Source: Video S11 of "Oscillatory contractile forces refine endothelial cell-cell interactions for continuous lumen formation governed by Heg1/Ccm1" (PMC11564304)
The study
The authors film living, anaesthetised zebrafish embryos while the dorsal longitudinal anastomotic vessel (DLAV) forms, as neighbouring endothelial sprouts join. They test what actomyosin contractility and genes linked to cerebral cavernous malformations, including krit1 (ccm1), do at endothelial junctions.

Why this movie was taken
It is an optogenetic test in a krit1 mutant embryo, imaged from 32 hours post-fertilization. Green is Cdh5-Venus (VE-cadherin), marking endothelial cell-cell junctions. Red is RhoA-BcLOV4-mCherry (opto-RhoA), a tool designed to move from cytosol to membrane in blue light and switch on RhoA signalling locally. The blue rectangle marks the region illuminated continuously with a 450 nm laser; red signal inside it can look magenta. Single panel, confocal, 40x objective. The opening is labelled "before activation"; later a clock is printed, reading 17:42 at the end (units not stated, probably min:s). No scale is given.

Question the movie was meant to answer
Does local activation of RhoA change the junctions in a krit1 mutant, and if so, how and where?

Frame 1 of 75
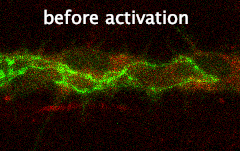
Endothelial cells of this krit1 mutant are building the DLAV, the vessel made when neighbouring sprouts meet along the dorsal trunk. Where they touch, VE-cadherin binds its counterpart on the next cell and links through catenins to actin. In forming anastomoses, such contacts typically begin as small patches and open into rings that surround a luminal pocket, and the junctions must remodel without losing adhesion. RhoA, through ROCK and myosin II, sets tension on that actin: moderate pull can reinforce or straighten a junction, whereas excess or misdirected pull can deform or open it. Krit1 loss has been linked to raised RhoA signalling in cultured endothelium [PMC8917353], yet to impaired contraction in zebrafish vessels [PMC12848307], and it leaves junctions zigzag or contorted [PMC11550478]. The test is therefore whether added local RhoA worsens or relieves this contortion.

Before activation, Cdh5-Venus traces a chain rather than one open ring: a small loop, a pinched and doubled stretch, and a large loop, with the upper and lower junctions meeting between them. These pinches look like twists or crossings, although overlap in depth would look the same. The mutant cells still hold together. Opto-RhoA lies diffusely through the cells with a few denser patches and no clear membrane outline, consistent with a mostly cytosolic, inactive tool. One still image cannot show whether the junctions are stable.

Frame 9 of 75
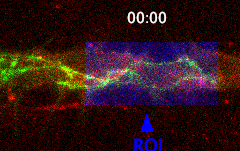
Blue light is now reaching one stretch of the DLAV, but the clock reads 00:00, so these junctions are essentially the starting state for the RhoA test. The contacts remain connected inside and outside the lit region, and the pinches between the loops persist. Between the two images the small loop that straddles the light boundary has flattened, its lower arc lying closer to the upper junction, and the Cdh5-Venus patches at its outer end are rearranged. Krit1 mutant junctions may therefore already be remodelling, although a shift in focus or position could contribute; either way, the change cannot be credited to sustained RhoA activation.

BcLOV4 tools reach the membrane within seconds in other cells [PMC9308134]. Here most opto-RhoA is still diffuse, but a line now follows the upper contact on both sides of the boundary, including a lit stretch that showed none before. This could be early recruitment, helped by scattered or imaging light, but a focus change or spill of the Venus signal could add to it. The densest spot, near the far tip of the larger loop, lies where a patch existed before. The paler VE-cadherin there should not be read as junction loss, because the blue overlay changes its contrast.

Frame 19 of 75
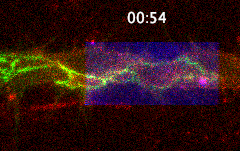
After almost a minute of light (if the clock reads min:s), the lit krit1 mutant cells keep their contacts. VE-cadherin still runs along both sides of the large loop, with no new gap, collapse or clear shortening, and the pinched stretch beside it is unchanged. The loop's lower junction now follows a cleaner, more deeply bowed arc. That could be early tension or ordinary remodelling, but unlit junctions also look crisper, so part of it is probably focus.

Opto-RhoA follows the upper contact as a fine line running from the unlit cells into the lit ones, so any membrane recruitment is not confined to the light. The more local change is the patch near the loop's far tip, which is denser and larger than at the start, having looked little changed at 00:18. In wild-type DLAV, this tool gathers into clusters together with myosin light chain when it is lit [PMC11550478], so light-driven clustering is a good candidate, although a moving vesicle or aggregate would look similar. RhoA can activate ROCK and myosin within tens of seconds in other cells, whereas reshaping a junction often takes minutes, so the absence of an obvious response does not yet show that these junctions resist RhoA.

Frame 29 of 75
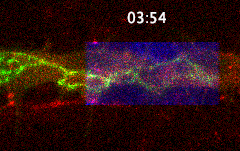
The krit1 mutant endothelial cells are remodelling their contacts over minutes, both in the light and beside it, without letting go. In the lit stretch, VE-cadherin still outlines both sides of the large loop, but the rounded lower junction has drawn into a V and the upper one into straighter segments meeting at a peak. Straighter, angular junctions are what rising actomyosin tension would produce. Cell spreading or a focus change could do the same, and the far end has become blurrier. The contact nearer the boundary becomes more divided: from about 03:36 a bridge of VE-cadherin splits the small loop into two adjoining rings, and the pinch beyond them persists, so the contorted chain has not begun to open.

The unlit neighbours change as well. The two junctions next door merge progressively farther from the lit region, leaving a longer single contact, while the outer part of the small loop opens into a squarer ring. Pull transmitted from lit cells is possible, since individual cells may span the boundary, but spontaneous mutant remodelling is equally plausible.

The dense opto-RhoA patch faded by about 03:18 despite continuous light, as did the line along the lit upper contact by about 04:00. Recruitment was therefore not stable in either place, and a passing vesicle or a transient active cluster would both fit.

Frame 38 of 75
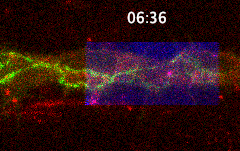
The krit1 mutant endothelial cells keep reshaping their contacts without separating, and the lit cells show no steadily building contraction. The two small rings beside the boundary fuse again: the bridge of VE-cadherin between them, still clear at 05:24, is gone by 06:36, leaving one wider ring that ends at the pinch inside the light. The large loop's lower junction changes from a V into a rounder, fainter arc but stays about as deeply bent, so it neither tightens nor clearly relaxes. Its upper junction runs slightly straighter, so any pull is uneven. The weaker VE-cadherin on the lower side and at the far end could mean dispersal, but focus drift or bleaching would look similar.

Outside the light, scattered VE-cadherin patches along the lower junction gather into a smoother strand, probably as a contact matures or its actin support aligns. The ring stays open while its outer wall turns more upright.

Opto-RhoA starts to gather at several lit sites. A spot inside the large loop flickers from about 04:48 and is persistent by 06:00, away from the junctions; the far-end cluster brightens and dims; and a dense cluster builds by 05:42 in a slender extension below the vessel. These could be light-induced clusters, as reported for this tool in wild type [PMC11550478], or vesicles.

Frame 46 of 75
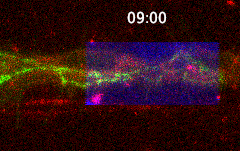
The lit krit1 mutant cells loosen the pinch between their small and large loops. At 07:30–08:06 VE-cadherin still draws an X where the upper and lower junctions meet inside the light. By 09:00 the arms have spread into two nearly parallel, patchy strands that carry the ring farther into the lit cells, with short bridges still linking them. A crossing that flattens into parallel strands is what tension along the junctions could produce, and wild-type cells of the same study also untie twisted junctions where myosin is enriched. Ordinary remodelling could do the same, and focus drift may sharpen the last step, when unlit junctions also shift. The large loop's lower arc becomes shallower and almost disappears, and its upper junction breaks into faint stretches although its peak remains; separation is not shown.

Outside the light, the lower junction becomes a smooth, continuous arc while the upper one dims. The ring keeps its upright outer wall, so the unlit crossing has not opened.

The opto-RhoA spot inside the loop moves up to the upper junction by 08:06, then disappears. The cluster near the far end grows and shifts, while the one in the extension below the vessel enlarges and stays in place. None outlines the loosening contact, so local RhoA activity there is not shown.

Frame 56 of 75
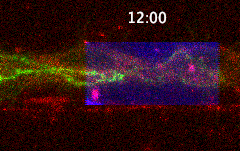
The krit1 mutant cells draw the loosened contact into an elongated VE-cadherin ring that straddles the light boundary. The ring's steep outer wall leans over from 09:54 and is a slanting strand by 10:30. It still meets the upper junction in the unlit cells, so the contact stays closed at that crossing. Within the lit cells, the two strands separate more clearly and meet at a bright inner tip, with a faint bridge remaining between them. The inner tip draws back gradually toward the unlit side and becomes blunter. This fits mild tension pulling on or compacting the contact, but ordinary ring remodelling could do the same, and the wall outside the light moves at least as much.

The large loop's lower arc becomes partly traceable again around 09:36–11:06, so its earlier fading was not lasting junction loss, and focus probably contributed. The peak persists and no gap opens. Opto-RhoA swells into a dense cluster near the far end by 10:30 and shrinks by 12:00, while the cluster in the extension below the vessel stays dense and in place. Neither outlines the junctions.

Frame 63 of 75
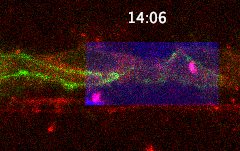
The krit1 mutant cells open the second crossing, outside the light, where the ring I described at 12:00 loses its closed outer end. There the upper and lower junctions still met in one shared contact. From about 12:54 VE-cadherin links the lower junction directly to the ring's slanting strand, and by 13:30–14:06 two separate junctions run into the lit cells. A chain of pinched loops has thus become one longer, more open contact, first loosened in the light and now freed beside it. Cells have probably slid or spread over each other, exchanging a short crossing for a longer contact, although overlapping junctions moving apart in depth would look similar. Tension spreading through cells that span the boundary could help; so could light-independent remodelling.

In the lit cells, the bright inner tip withdraws slightly further and tightens into a small hook, still joined to a faint strand. This fits modest local pull, but ordinary remodelling remains possible. The far peak sharpens without a gap.

Opto-RhoA's far-end cluster enlarges and elongates beside the upper junction from 12:54, without spreading along it. Such dense, growing clusters are found in the lit cells but not in the unlit stretch of vessel. A spot deeper below lies outside the vessel, so it does not test whether light causes them.

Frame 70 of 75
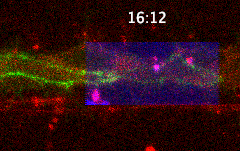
The krit1 mutant cells enter a quieter phase, keeping the rearranged contacts rather than pulling them further. Outside the light the two separate junctions persist, so the exchange I described at 14:06 was not a momentary overlap. VE-cadherin along the lower one evens out from patches into a smoother strand, while the clump at its bend narrows to a small spur, probably the remnant of the old crossing being tidied up.

In the lit cells, the inner tip hardly withdraws further and its hook blurs into a broader patch. Under continuous light, that argues against steadily building contraction. The large loop's faint lower junction, strongly folded around 07:00, now runs almost straight beneath the peak, which stays in place. Adhesion holds, and a slow straightening under tension is possible, as is simple relaxation.

Opto-RhoA forms a new spot at the foot of the peak by 14:24 that remains there, while the far-end cluster repeatedly changes shape and lies on the VE-cadherin of the upper junction around 15:36–15:54. In wild type, lit opto-RhoA clusters have been seen at junctions [PMC11550478], so recruitment is possible. The adjoining junction neither shortens nor bends, however, and vesicles beside it would look the same.

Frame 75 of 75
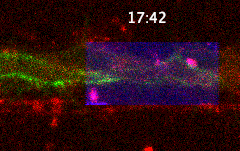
The krit1 mutant cells end with their contacts connected and untangled, and with no contraction that builds in the light. The bright inner tip, a broad patch at 16:12, sharpens into a wedge by 17:24 as its two strands converge. It does not advance again: its bright end stays where it was or slips slightly back, while thin strands continue from it to the peak and to the nearly straight lower junction of the large loop.

Outside the light, VE-cadherin's spur lasts until 17:06, then merges into a compact clump on the lower junction, probably as the old crossing is absorbed. The two junctions remain separate there.

Opto-RhoA's spot at the foot of the peak proved temporary, fading by 17:06 and returning weakly. The far-end cluster lies along the upper junction until 17:24, then rounds up, which would fit a transient active cluster or a mobile vesicle. The cluster in the extension below the vessel stays dense and in place.

Overall, the twisted chain opened into one elongated contact, beginning in the light and finishing beside it. That order fits local RhoA helping mutant cells untie their junctions, but remodelling on both sides, and no myosin readout, leave a light-independent change possible.

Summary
Endothelial cells building the DLAV must reshape VE-cadherin contacts without losing adhesion. RhoA normally drives ROCK and myosin II to tense the actin behind those contacts, and krit1 loss leaves them zigzag or contorted [PMC11550478]. Before activation, the mutant contacts already formed a chain of loops with pinches between them. At 00:54 the lit junctions were intact. The large loop's lower junction became V-shaped and stayed strongly folded until about 07:00. The small loop by the boundary split into two rings at 03:36–05:24 and fused again by 06:36. Inside the light, the X-shaped pinch beside it loosened into two parallel strands between 08:06 and 09:18, giving a ring that straddled the light boundary by about 10:30. Its inner tip drew back until about 14:06 and then nearly stopped. Outside the light, the outer crossing opened between 12:54 and 13:30, and its two junctions stayed apart. By 16:12 the large loop's lower junction was almost straight. Opto-RhoA was mostly diffuse, with an early faint line along one contact and dense clusters that built up in the lit cells. No clear gap opened.

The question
The movie gives a suggestive but incomplete answer. Junctions did change after lighting: a contorted chain became one elongated contact with two mostly separate sides. The lit pinch loosened first (08:06–09:18), and the unlit crossing followed about four minutes later (12:54–13:30). One contact tip pulled back modestly, and a lit junction straightened late. This fits RhoA tension helping krit1 mutant cells untie twisted junctions, as wild-type cells in the same study do where myosin is enriched. In that study's unlit krit1 movie, a crossed contact also cleared, but over roughly 20 minutes. The light is not shown to be the cause: the cleanest opening lay outside it, neighbouring junctions were moving throughout, and nothing grew steadily under continuous light. Individual cells may span the boundary, so the unlit crossing is not an independent control. Myosin was not reported, and this movie has no unlit or light-only comparison.

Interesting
First, the crossings opened in sequence, and the unlit one exchanged a short crossing for two separate junctions in under a minute once it began (12:54–13:30), lasting to the end. Cells may have slid apart or untwisted as the contact came under tension. I am moderately sure; full z-stacks with mosaic cell labelling would exclude overlap in depth.

Second, opto-RhoA formed dense clusters near the far end, at the foot of the peak and in an extension below the vessel, all lit; the unlit stretch of vessel had only small or passing spots. In wild type, lit clusters of this tool coincide with myosin light chain clusters [PMC11550478], so these may be active sites. Some moved or vanished, so vesicles or aggregates remain possible; a RhoA activity sensor, endosome markers and a signalling-dead tool would help.

Third, VE-cadherin faded more around the lit large loop (by about 45%) than along unlit junctions (about a third), yet the lit contacts beside the boundary faded no faster than unlit ones. Bleaching by the activating light alone should have affected both lit sites, so focus drift or local dispersal is likelier. Confidence is low; light-only controls, ROCK inhibition and an independent membrane marker would separate these.

